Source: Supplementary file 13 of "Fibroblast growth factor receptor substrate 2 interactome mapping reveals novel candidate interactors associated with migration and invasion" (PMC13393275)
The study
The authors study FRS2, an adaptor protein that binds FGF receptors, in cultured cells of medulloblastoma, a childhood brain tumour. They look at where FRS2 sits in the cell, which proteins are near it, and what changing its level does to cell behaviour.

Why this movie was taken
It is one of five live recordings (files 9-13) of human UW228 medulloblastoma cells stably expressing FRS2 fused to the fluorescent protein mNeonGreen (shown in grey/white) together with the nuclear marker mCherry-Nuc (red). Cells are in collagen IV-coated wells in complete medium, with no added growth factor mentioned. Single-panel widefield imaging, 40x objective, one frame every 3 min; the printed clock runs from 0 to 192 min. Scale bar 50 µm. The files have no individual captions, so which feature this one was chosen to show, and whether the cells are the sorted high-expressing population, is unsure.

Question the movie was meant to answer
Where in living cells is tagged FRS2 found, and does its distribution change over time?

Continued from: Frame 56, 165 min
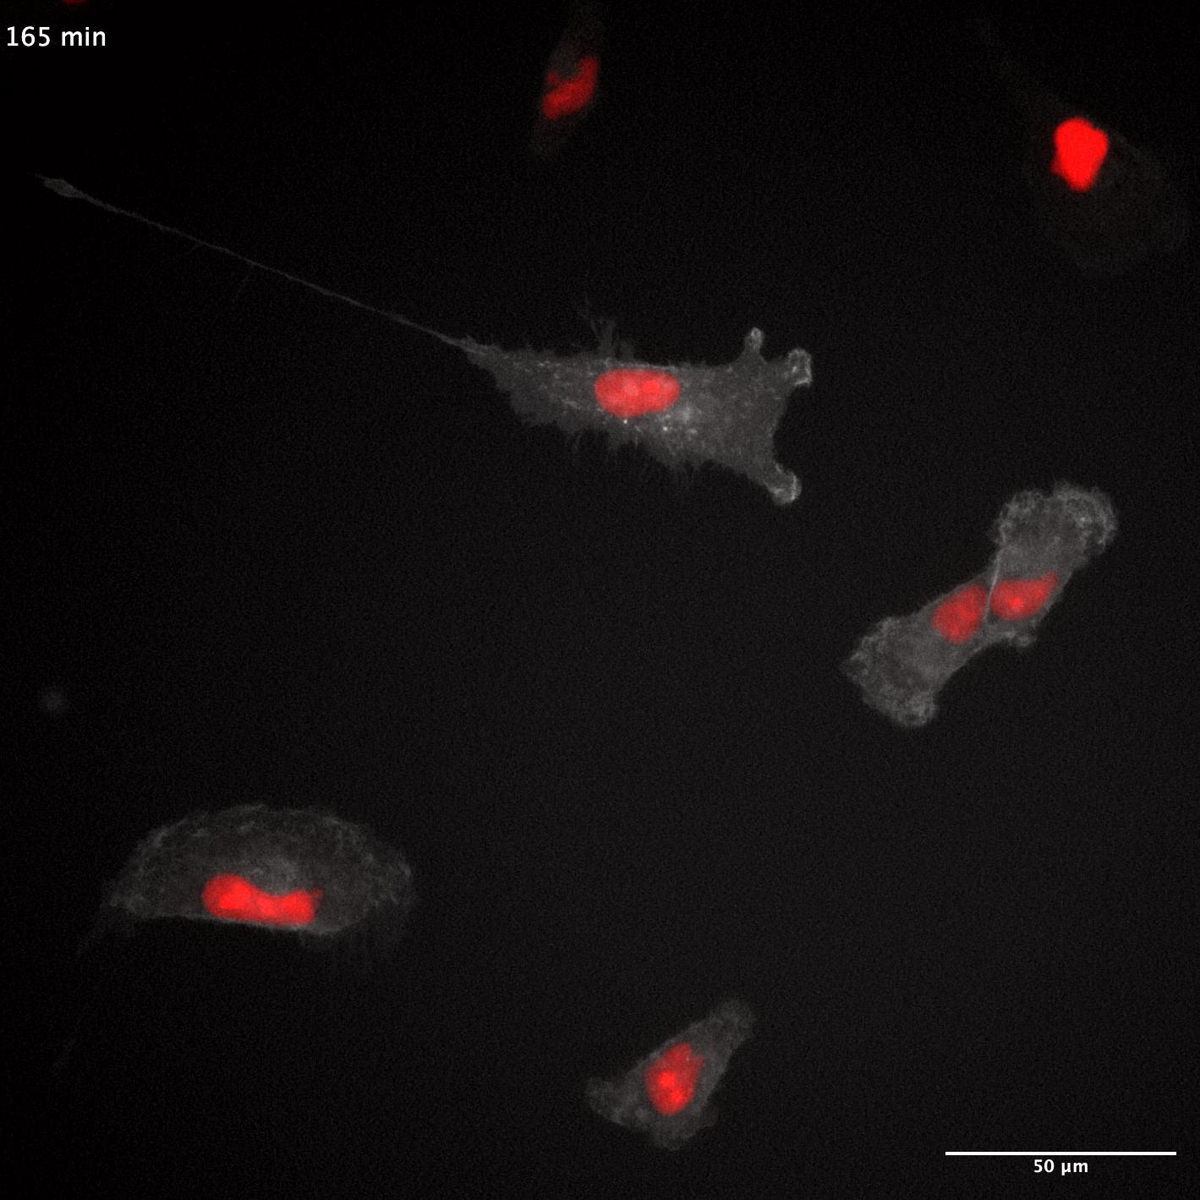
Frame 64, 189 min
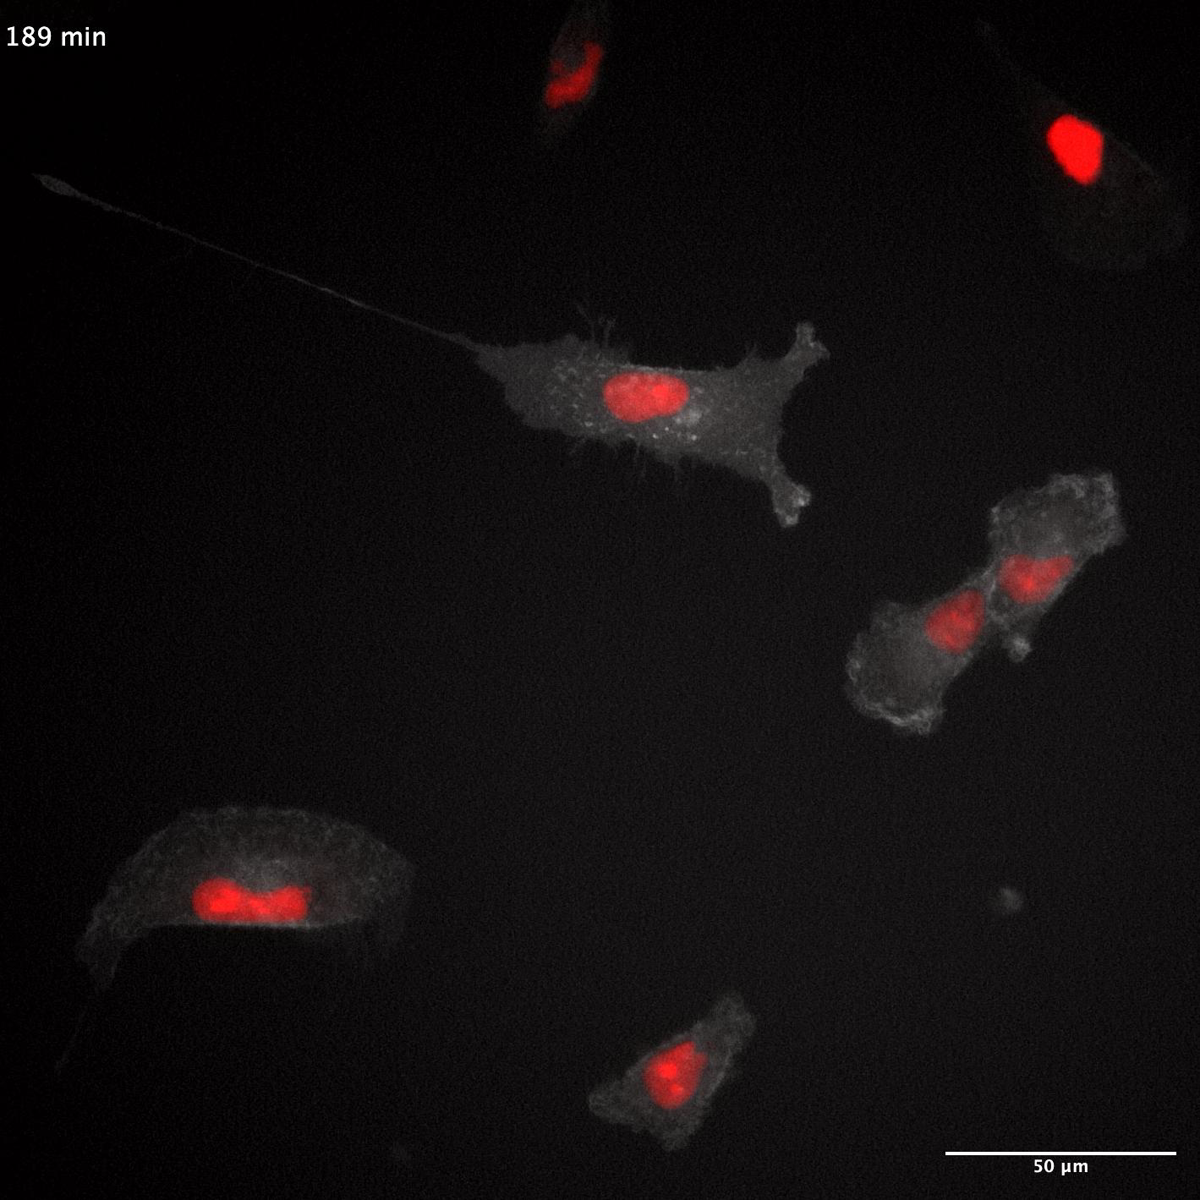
The sister cells are separating further, each moving with its own front. Nuclear spacing grows from about 13 to 19 µm, and the outer ruffles advance about 2–3 µm at each end, so each nucleus is probably drawn toward its own front; the upper sister's nucleus moves most, about 5 µm. Their FRS2-marked contact shortens to roughly 10 µm but persists. A small ruffled knob becomes more distinct beside it, and abscission remains unconfirmed.

The polarised cell's front becomes a two-pronged fork. The stalked knob collapses by about 174–177 min, then the corner lobes lengthen away from each other, widening their tip-to-tip span from about 33 to 44 µm. The edge between advances only about 1 µm, suggesting competing protrusions rather than one consolidated front. From about 180 min the lower prong's own tip starts to split into two knobs. The spiky rear flank fills into a smooth sheet, and the tail tip still holds.

The crescent cell extends its trailing corner by about 7 µm along its attached fibre, and its nucleus shifts about 2 µm that way. The fibre probably offers existing adhesions for respreading. FRS2 follows these membranes without any global relocation.

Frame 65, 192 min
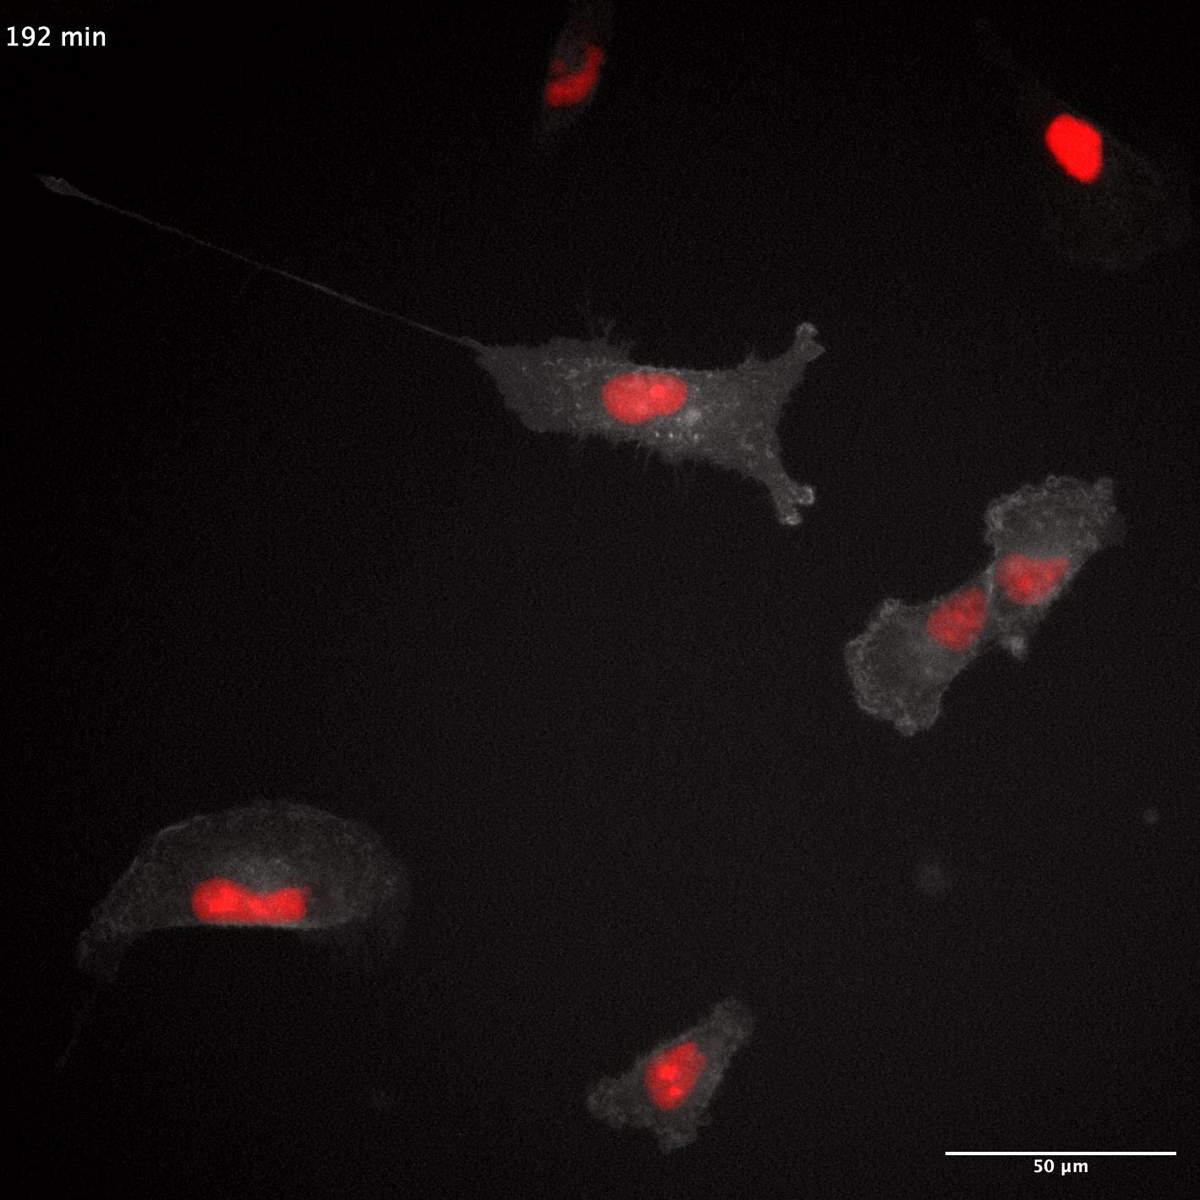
Membrane ruffles turn over within these last 3 min while the cells barely travel. In the lower sister, the thick FRS2-rich fold along the outer margin breaks down into finer folds spread around the front, and the upper sister's folds also rearrange. Actin-driven ruffles are probably collapsing and re-forming, taking membrane-bound FRS2 with them. Nuclear spacing holds at about 18–19 µm and the FRS2-marked contact persists, so the movie ends with the sisters still attached and abscission unresolved.

In the polarised cell, the notch in the lower prong's already split tip deepens between two small FRS2-bright knobs, so protrusion there stays divided. The upper prong and nucleus hardly move, and the tail remains attached.

Across 192 min, FRS2 stays on the cell surface, brightest at folds and contacts, with some internal puncta. Its pattern changes mainly with cell shape. Without a separate membrane marker, crowded membrane cannot be distinguished from selective FRS2 enrichment, nor can the puncta be confirmed as endosomes.

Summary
FRS2 couples FGF receptors to RAS-MAPK signalling and, from other work, is held on membranes with the help of an N-terminal lipid (PMC3250484). Here the tagged protein outlines the surface of UW228 cells as they crawl and divide.

The polarised cell moves its nucleus about 24 µm and its leading tips about 35–40 µm while its tail tip stays anchored. Its broad ruffled front splits into lobes from 84 min and becomes a two-pronged fork by 189 min, probably because protrusion persists at a few sites. The crescent cell ruffles without advancing; its broad end recedes about 4 µm.

The round mitotic cell elongates at 36 min and is two daughters by 42 min. mCherry-Nuc becomes nuclear again by 48 min, and the daughters respread from 54 to about 90 min. They slide along an FRS2-marked contact, exchange ends by about 126 min, face opposite ways by 141 min, and pull apart until only a short contact remains at 192 min. Both inherit FRS2; final abscission was not visible.

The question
The movie answers this partly. Tagged FRS2 lies mainly at the cell surface, including tails and fine fibres, and is brightest on ruffles (0 and 24 min), the rims of rounded daughters (69 min) and their contact (141 min). Some also lies in internal puncta. Its distribution changes as membranes fold, flatten or meet, with no wholesale move into the nucleus or cytoplasm.

In the polarised cell's body, FRS2 signal per area falls by about half and total signal by about a third, while the crescent and small cells lose about a quarter. Bleaching and spreading (the body's area grows by about a quarter) therefore probably explain most of the dimming. Edge and interior fade alike and the puncta near the nucleus do not become more numerous; they stand out as their surroundings dim. This gives no support for internalisation over time. Without a membrane or endosome marker, selective enrichment and vesicle identity remain open.

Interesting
The polarised cell's tail thins to about half its apparent width or less, close to the resolution limit, yet lengthens only about 5–10 µm from roughly 100 µm while the nucleus moves 24 µm. So little lengthening makes simple stretching insufficient; the tail may be losing cytoplasm and membrane to the body. I am sure of the thinning, less of the cause. Volume and membrane dyes, plus laser cutting to test tension, would help.

The sisters polarise in opposite directions after sliding past each other (117–192 min). Their contact may set each cell's rear, as contact inhibition of locomotion does in other cells (PMC4761371), or polarity may be inherited from division. In another recording from this study (file 12), two cells that start apart meet, lie along an FRS2-marked line and then face opposite ways, and here the sisters exchange ends first; both favour contact. The pattern is clear, but from one pair in each recording. Scoring many divisions and collisions, with centrosome and Rac reporters and contact blocked, would test this.

The low-expressing cell's lobed nucleus becomes a smooth oval by 192 min. It could be relaxing or rotating, perhaps as cytoskeletal forces change. I am moderately sure of the outline change, because the signal is saturated and two-dimensional. Confocal stacks with a lamin marker, and actomyosin or microtubule inhibitors, would distinguish these.

